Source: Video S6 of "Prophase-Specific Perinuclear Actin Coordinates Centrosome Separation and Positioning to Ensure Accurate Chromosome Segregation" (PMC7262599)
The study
The authors use human U2OS cells carrying an analog-sensitive Cdk1 (cdk1as). The drug 1NM-PP1 blocks this Cdk1 and holds the cells in late G2, with separated centrosomes and an intact nuclear envelope. They test which forces position the two centrosomes and what opposes Eg5, the kinesin that pushes centrosomes apart.

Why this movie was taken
To see actin and microtubules together in living arrested cells once Eg5 is inhibited. Cells had 16 h in 2 µM 1NM-PP1; 5 µM STLC (Eg5 inhibitor) was added at the start of imaging. Green: GFP-alpha-tubulin (microtubules, including those radiating from the centrosomes). Red: SiR-actin (a live actin probe). The nucleus has no marker of its own. Single panel, with parts of neighbouring cells at the edges. Frames are probably maximum projections of a confocal stack. The clock is h:min, from 00:00 to 04:00; the frame interval is not stated for this movie. Scale bar 10 µm.

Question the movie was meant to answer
Where are actin and microtubules relative to each other and to the centrosomes after Eg5 inhibition, and does this change over time?

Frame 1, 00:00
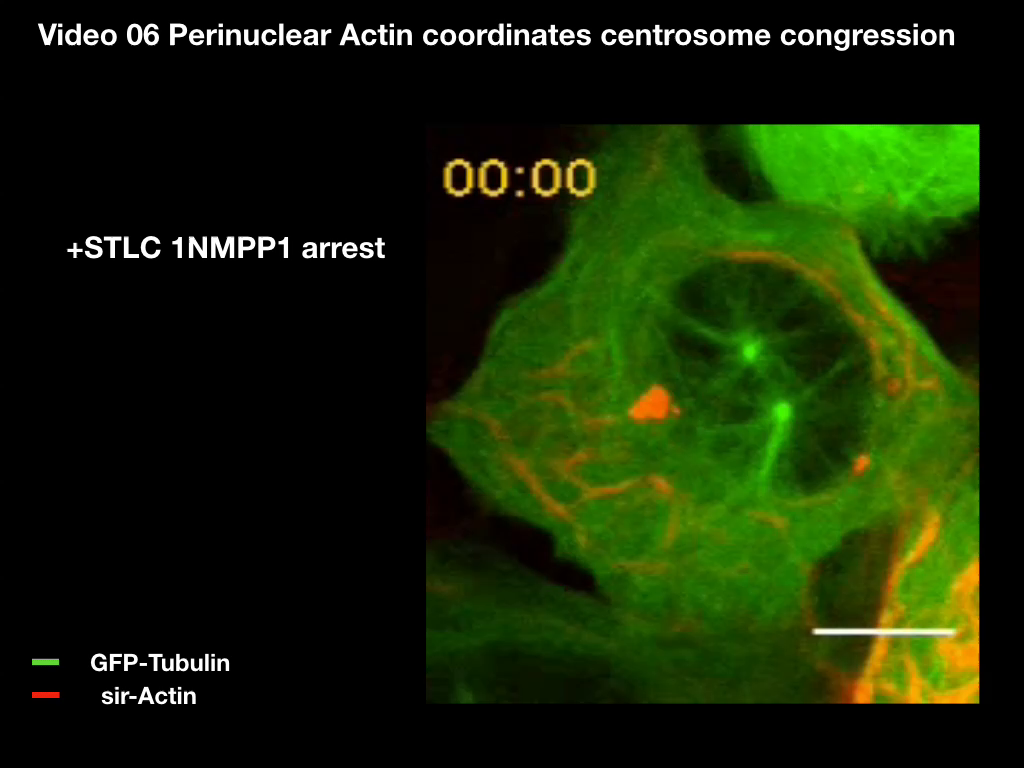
This U2OS cell is held just short of mitosis. With Cdk1 blocked, it has duplicated its centrosomes but cannot dismantle its nuclear envelope, and the nucleus still excludes soluble tubulin, leaving a dark territory about 15 µm across. Normally, tetrameric Eg5 slides antiparallel microtubules from the two asters apart, separating the centrosomes along the nuclear envelope. Opposing forces could come from dynein, from microtubule dynamics or from actin, which could pull on the asters or act as a barrier or scaffold. STLC has just been added to remove Eg5's outward push, so any remaining inward force should show itself.

At this point the two centrosomes are distinct and about 5 µm apart, lying over or under the nucleus in this probable projection. Each nucleates an aster reaching toward the nuclear edge, and one also carries a thick, straight tubulin-rich process, probably a microtubule bundle. SiR-actin marks a curved cable along one side of the nuclear rim, with small foci nearby, a branching cytoplasmic network on the opposite side, and a dense clump beside the nucleus that could be an actin aggregate or accumulated probe. No prominent actin structure joins the centrosomes. One frame cannot tell whether they have already begun to move together.

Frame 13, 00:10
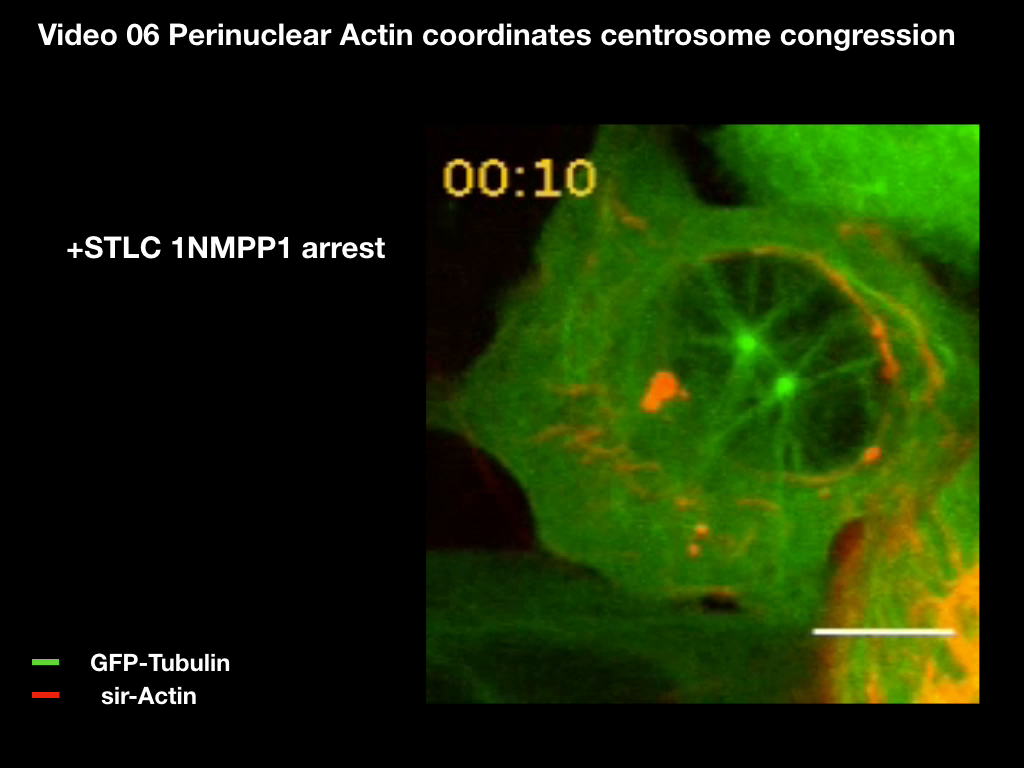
Over its first ten minutes in STLC, the cell remodels its microtubules and actin, and the first possible sign of centrosome congression appears. The centrosomes go from about 5 µm apart to 5.5 µm at 00:05, then to 4 µm by 00:10. That last step, about 1.5 µm in five minutes, is more than measurement scatter, so Eg5's outward push may already be failing. Still, one step in projection could also be a tilt of the pair, so a lasting inward pull is not yet shown.

The thick tubulin process on one centrosome shortens to a stub at 00:05 and is gone by 00:10, leaving thin fibres in a more even aster. A bundle may have depolymerised or splayed, though a resorbing primary cilium or a tilt in depth could look similar.

The actin cable along the nuclear rim persists and carries brighter foci, and some astral microtubules reach toward it. Meanwhile the cytoplasmic actin network breaks into short, wavy pieces and puncta. Perinuclear actin thus seems steadier than cytoplasmic actin, but contact with microtubules, or force between them, is not shown.

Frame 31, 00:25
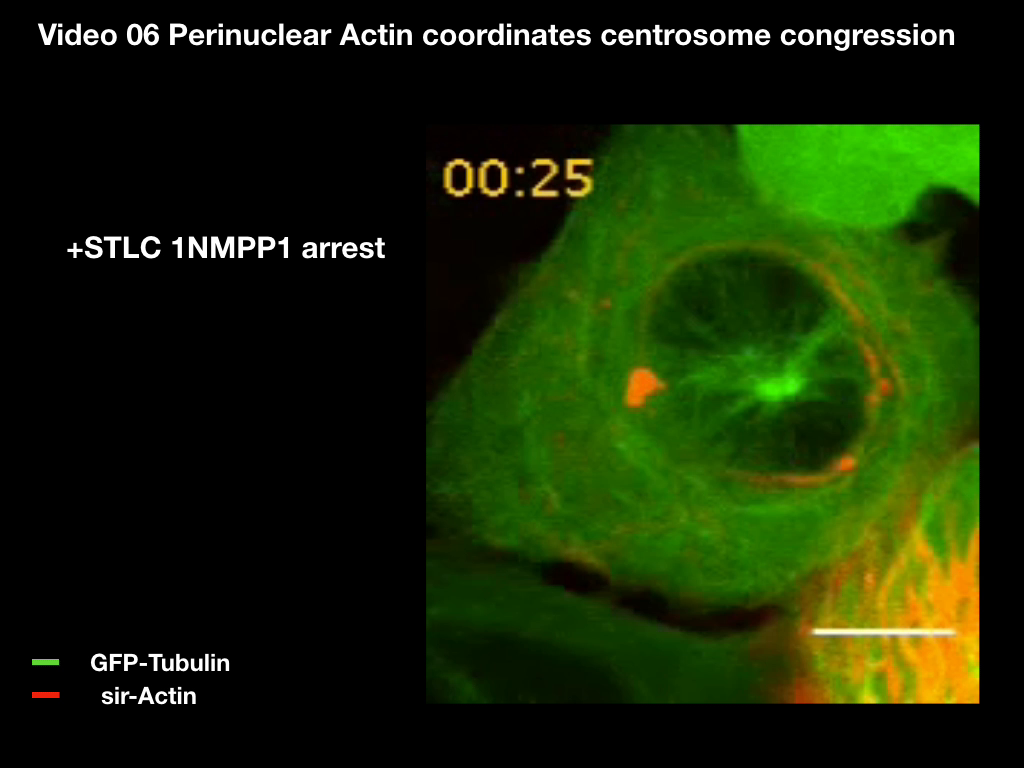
The centrosomes now come together: with Eg5 blocked, an inward force dominates. From about 4 µm apart, they close to roughly 2.7 µm at 00:15 and by 00:20 form one short, bright bar with foci about 1.3 µm apart, still elongated at 00:25, so they may be touching but not fused. The pace matches the 1.5 µm step before 00:10, so that step was probably the start. Closing at about 0.3 µm/min is far slower than single motors walk, so drag or microtubule turnover probably limits it. Once paired, they do not simply ride with the nucleus: between 00:20 and 00:25 the nucleus shifts one way and the pair the other, about 3 µm of sliding over the envelope.

The two asters become one shared radial array at 00:20, then a lopsided one, with a thick bundle toward the actin-lined rim and a spray toward the opposite side. Microtubules pulled or bundled along preferred tracks could do this, as could tilt of the pair.

SiR-actin still lines the rim and now traces more of it, while the wavy cytoplasmic pieces mostly disappear, perhaps partly through a focus shift. No actin visibly bridges the centrosomes, so any actin contribution probably acts from the nuclear periphery; dynein remains an alternative.

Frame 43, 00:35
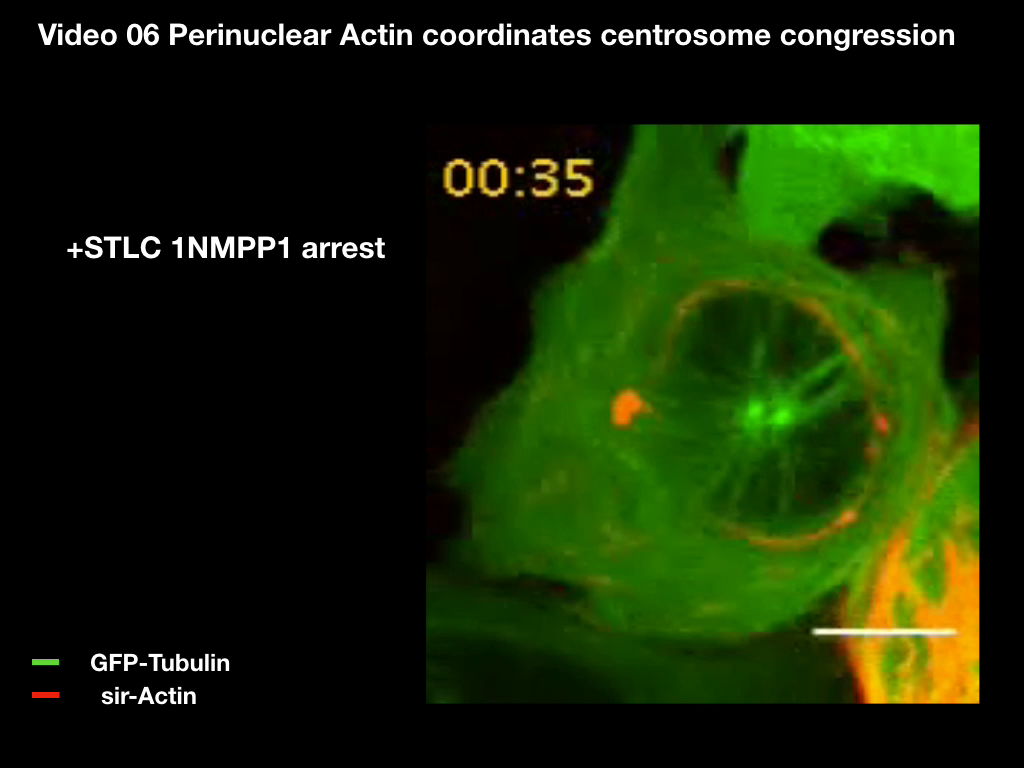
The centrosomes have stopped closing and now sit as a neighbouring pair: the short bar of 00:25 resolves into two foci about 1.8 µm apart at 00:30 and 2 µm at 00:35. They are close but not fused, and the small reopening is within the range of tilt or fluctuation. Inward force may now be balanced by steric resistance between the two asters, or simply have little distance left to act over.

The lopsided spray becomes a more radial array around the pair, with thin microtubules reaching several sides of the nucleus. Two thick bundles still run toward the actin-lined rim, suggesting stabilisation or bundling on that side, though no actin joins the centrosomes themselves.

SiR-actin now also outlines the opposite shoulder of the rim, so perinuclear actin encloses more of the nucleus, by assembly or a focus shift. Meanwhile the cell edges retract and the nucleus shifts between 3 and 4 µm. The pair follows by only about 2 µm, so it is coupled to the nucleus only loosely and ends close to the nuclear centre. More microtubules reaching the rim on several sides could help centre it there.

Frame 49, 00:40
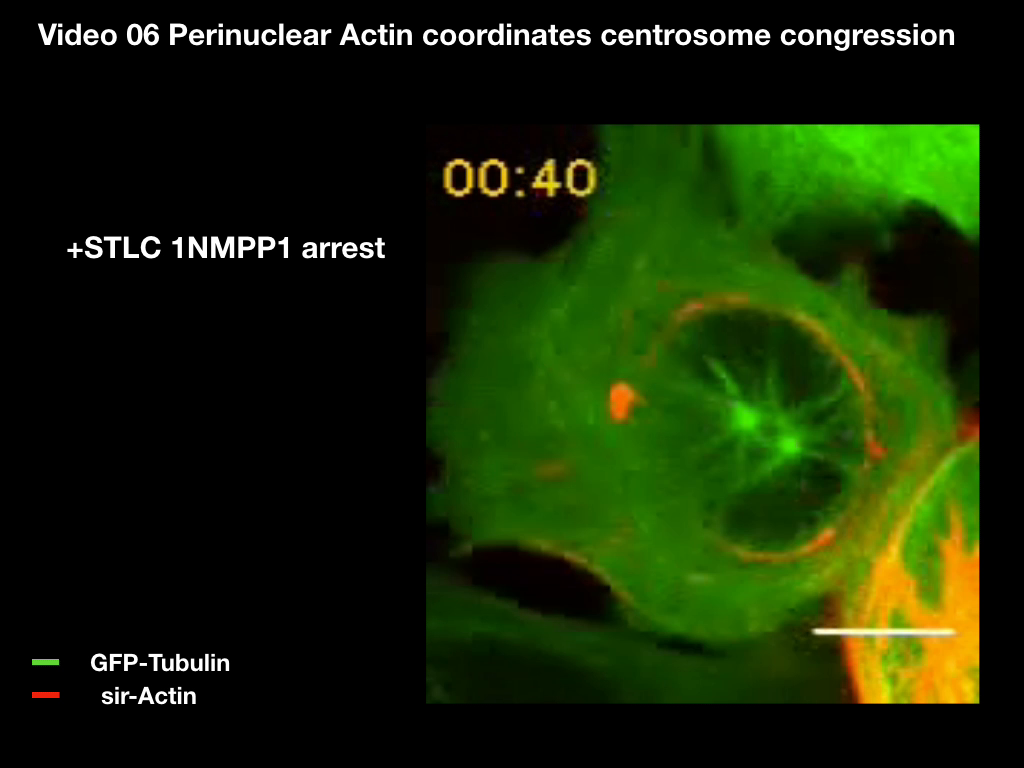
The centrosomes separate again and turn, so the tight pairing of the previous notes was not a stable end state. From about 2 µm apart they open to about 3.6 µm, and their axis swings by roughly 20 to 30°, while actin foci on the nuclear rim shift much less around the nucleus. The pair therefore seems to turn partly independently of it, though tilt could contribute to the apparent opening. With Eg5 presumably inhibited, uneven pulling on the asters or residual microtubule pushing could separate them.

The two thick bundles toward the actin-lined rim are gone, replaced by shorter, finer microtubules around each centrosome, plus one thicker bundle on another side. Those rim-directed bundles were thus transient, weakening the idea of lasting stabilisation there.

Perinuclear actin persists without bridging the centrosomes. The cell spreads outward on one flank, while a concave edge beside a newly opened gap becomes lined with actin, consistent with local tension.

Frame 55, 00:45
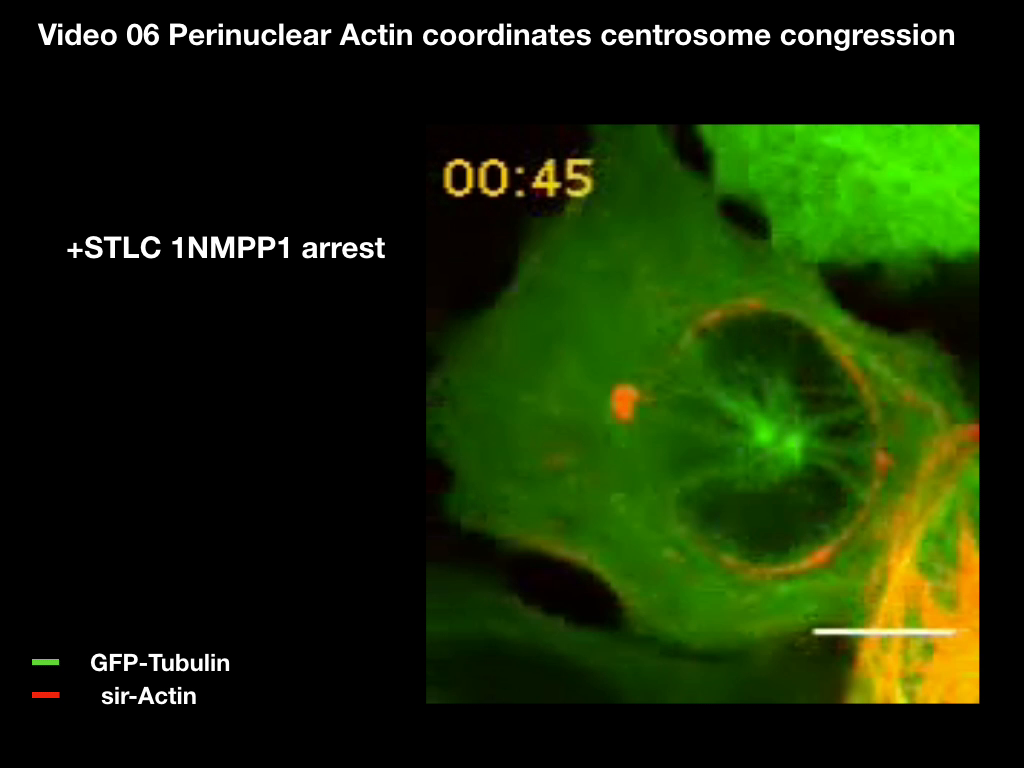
The centrosomes close in again, so the opening at 00:40 was a brief excursion and an inward bias still acts with Eg5 presumably inhibited. They go from about 3.6 to 2.2 µm apart, roughly 0.3 µm/min, similar to the first approach. Most of the displacement is by one centrosome, but the nucleus also shifts about 1 µm, so which one moves along the envelope is uncertain. This back-and-forth suggests fluctuating forces on the two asters rather than a steady pull.

The short thick bundle beside that centrosome loosens into a broader spray, while more long, thin microtubules fan from the pair toward the actin-lined rim. A tubulin-rich band now separates two dark nuclear lobes, possibly because the asters sit in a groove of the nuclear envelope.

Perinuclear actin remains, tracing more of the lower rim, but still no actin visibly joins the centrosomes. The flank that spread at 00:40 retracts and gaps open beside a neighbour, so cell-edge remodelling continues alongside centrosome movement.

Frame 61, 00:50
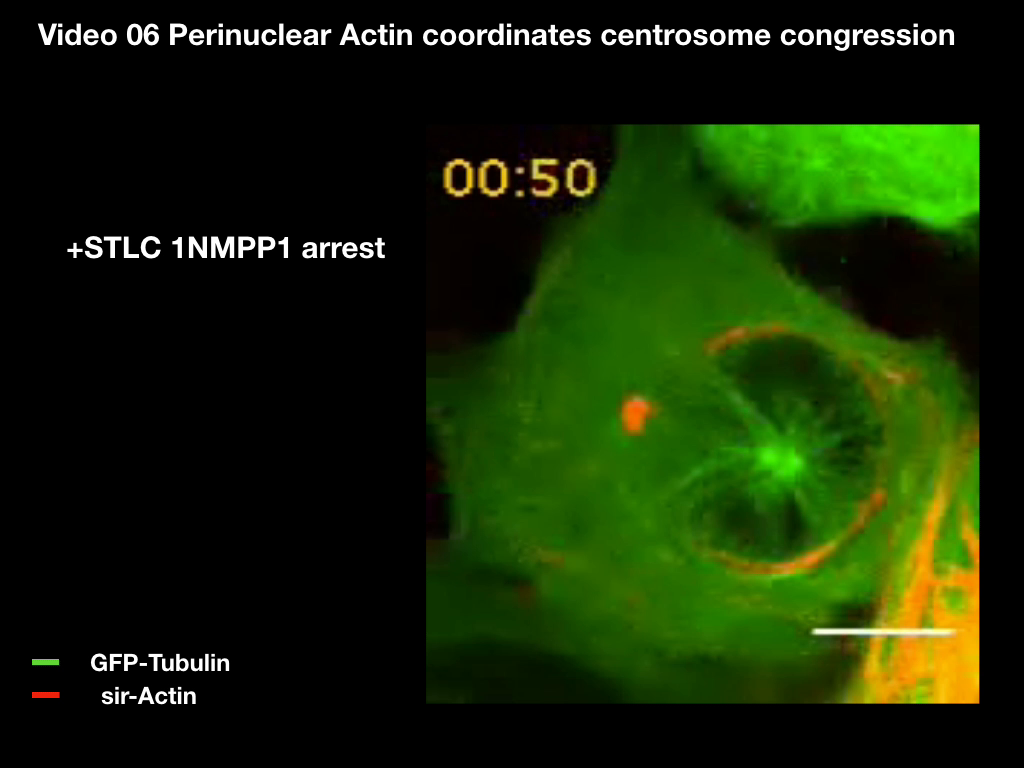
The centrosomes draw slightly closer again, from about 2.2 to 1.8 µm apart, their tightest pairing since 00:30. They remain two foci, so this is consistent with a recurring inward bias without Eg5 but not with fusion.

The pair also moves about 1.6 µm toward the lower nuclear rim. The upper rim moves in the same direction while the lower rim stays nearly still, so the nucleus is changing shape rather than simply drifting, and the asters probably move partly with its envelope. The tubulin-filled zone between the dark lobes now forms a sharper wedge, with microtubule bundles along both sides. This strengthens the idea of a nuclear groove, though not whether microtubules deepen it.

SiR-actin becomes patchier, fading along the side rim but thickening into a lower arc. Its ends flank the wedge, and one bundle points toward the upper end, but neither contact nor an actin bridge between centrosomes is visible. The cell withdraws farther from one neighbour and fills the gap on its opposite flank, so whole-cell forces may also deform the nucleus.

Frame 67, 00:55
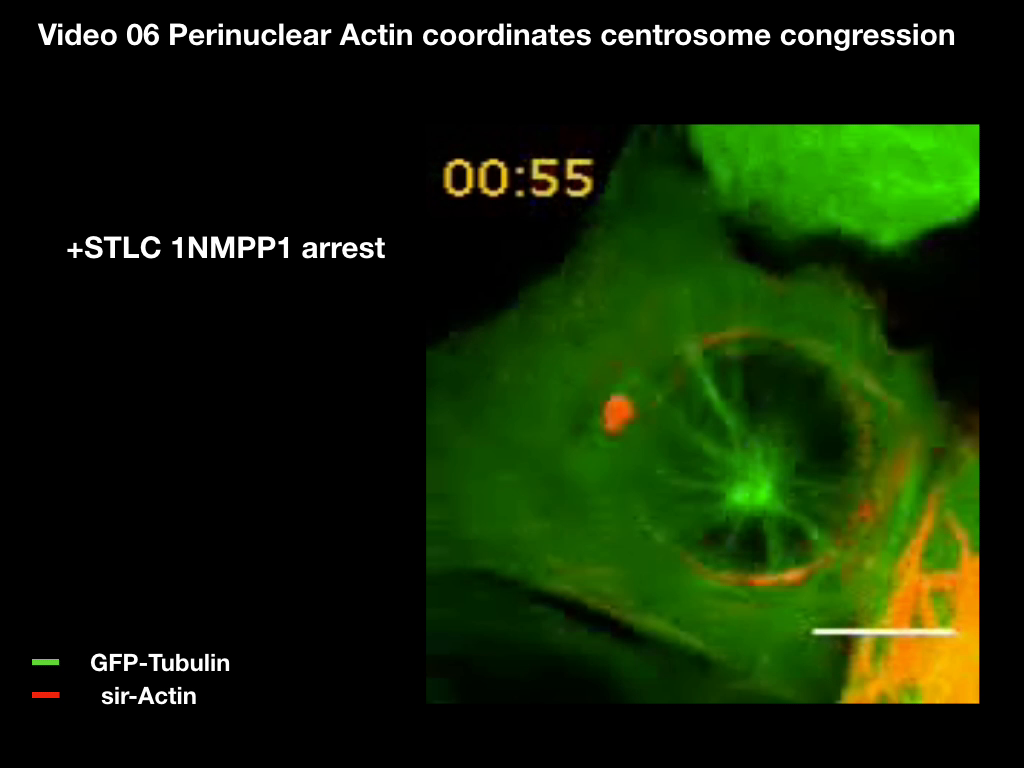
The two centrosomes now travel as a unit: they stay about 1.7 µm apart while the pair moves roughly 3 µm toward the lower nuclear rim, and their short axis seems to turn. The nucleus shifts only about 1 µm, so the asters probably slide along the envelope, more clearly than in the previous interval. Pairing without Eg5 therefore does not anchor them.

One microtubule bundle lengthens from about 7 to 11 µm, now reaching the upper rim right beside the end of the actin arc. The pair moves away from this site, so growth against it could push, or pulling on other microtubules could dominate. Shorter microtubules reach toward the lower actin arc; adjacency in projection does not prove attachment.

The sharp wedge broadens as thin microtubules spread around the pair, but two dark lobes remain: a large upper one and a lower one that shrinks as the pair advances on it. A groove that moves with the asters fits this, though no nuclear marker can confirm it. SiR-actin becomes thinner above and speckled along the side, still without bridging the centrosomes. The cell also spreads into the gap above the nucleus.

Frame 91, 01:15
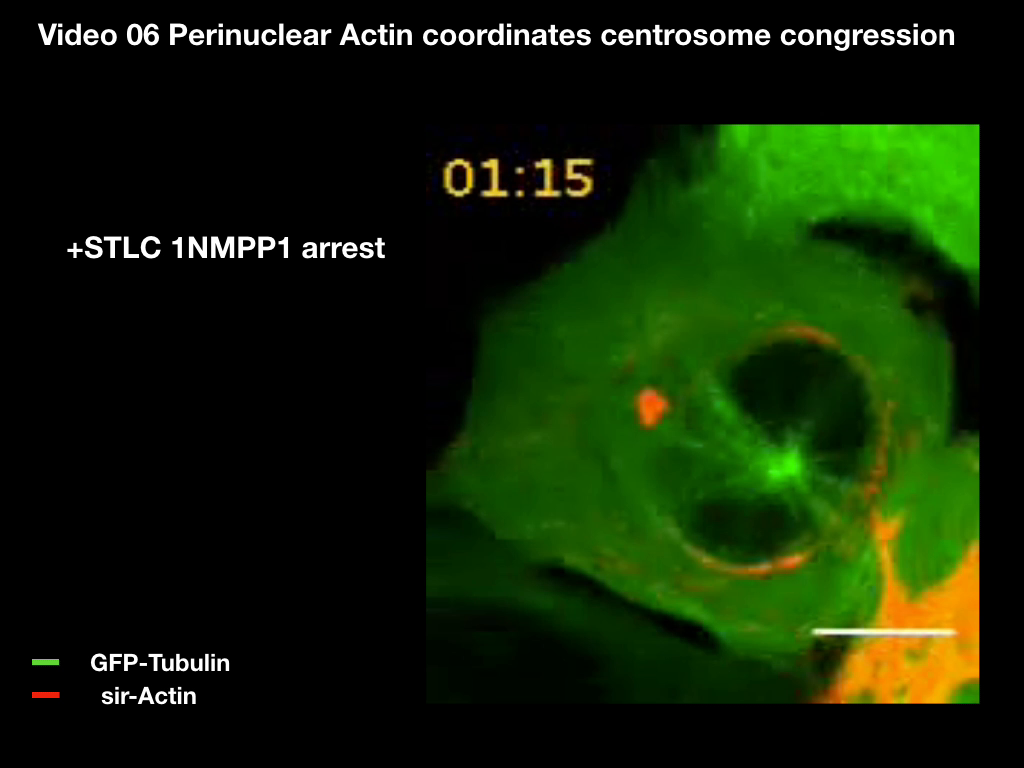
The centrosomes settle into a very close pairing, matching the tightest so far at 00:20, so the inward bias without Eg5 persists. They draw together steadily, from about 2 µm apart at 01:00 to 1.7 µm at 01:05, 1.4 µm at 01:10 and 1.3 µm at 01:15, when the two foci blend into one compact body. Fusion is not shown.

Over the whole interval the pair moves back from the lower rim and toward the side rim, and much of this is shared with the nucleus. Meanwhile the dark nuclear territory stays divided into two lobes, with a tubulin-filled wedge between them and the pair at its apex. The groove therefore persists, and microtubule-based forces may indent the envelope there.

Several long bundles at 01:00 swing about 20° and become a frayed band along the wedge, repeatedly ending near one end of the upper actin arc. That arc shortens while the lower one persists. Actin still lines the nucleus without bridging the centrosomes. The cell also spreads toward its upper neighbour and retracts on the opposite flank, which could help reshape the nucleus.

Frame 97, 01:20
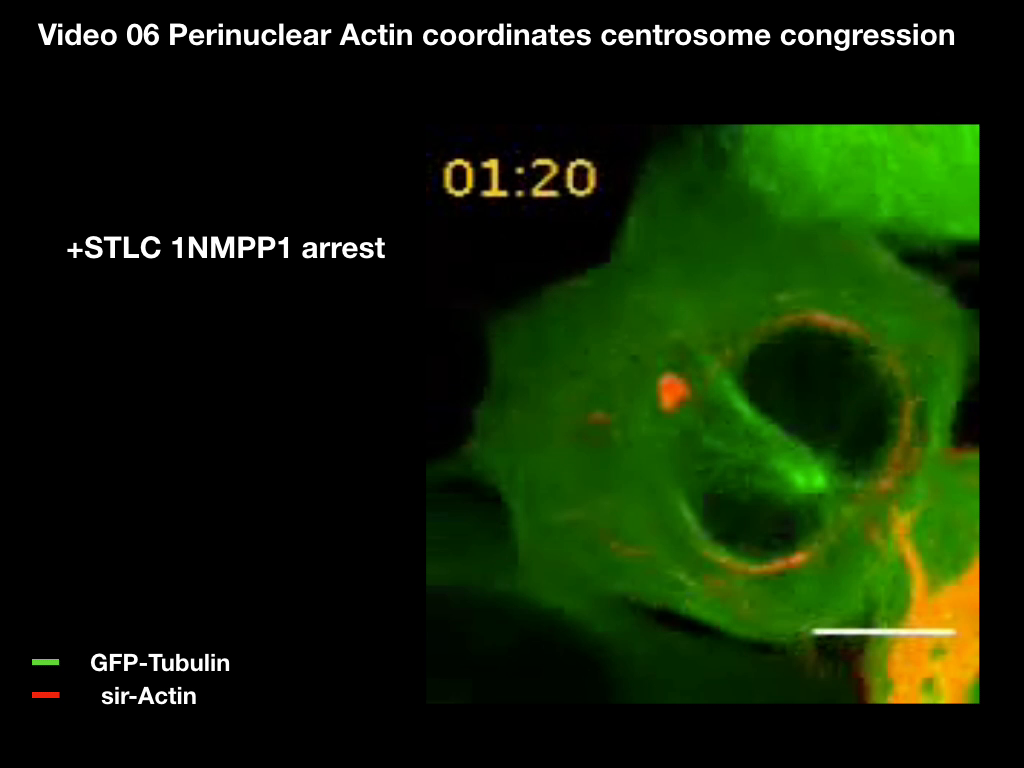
The centrosomes remain a tight pair that moves as a unit, and the asters become strongly one-sided. They stay about 1.3 µm apart and remain two foci, slightly easier to tell apart than at 01:15, so the compact body then was probably overlap in projection, not fusion.

The pair shifts roughly 2 µm, most of it relative to the nuclear lobes, farther along the wedge toward the actin-lined side rim. Its microtubules trail behind like a brush: the edge-hugging bundle is thick and continuous for about 9 µm along the upper lobe, while the fibres on the leading side largely disappear. Growth against the far end could push the pair forward, or the walls of the groove could align microtubules that trail passively. The wedge persists as the upper lobe becomes rounder, supporting a real nuclear groove.

The bundle again ends near the upper actin arc, which lengthens along with the side-rim actin. No actin bridge joins the centrosomes. The upper rim shifts as the cell spreads into the gap beside its neighbour, so cell-edge forces may contribute.

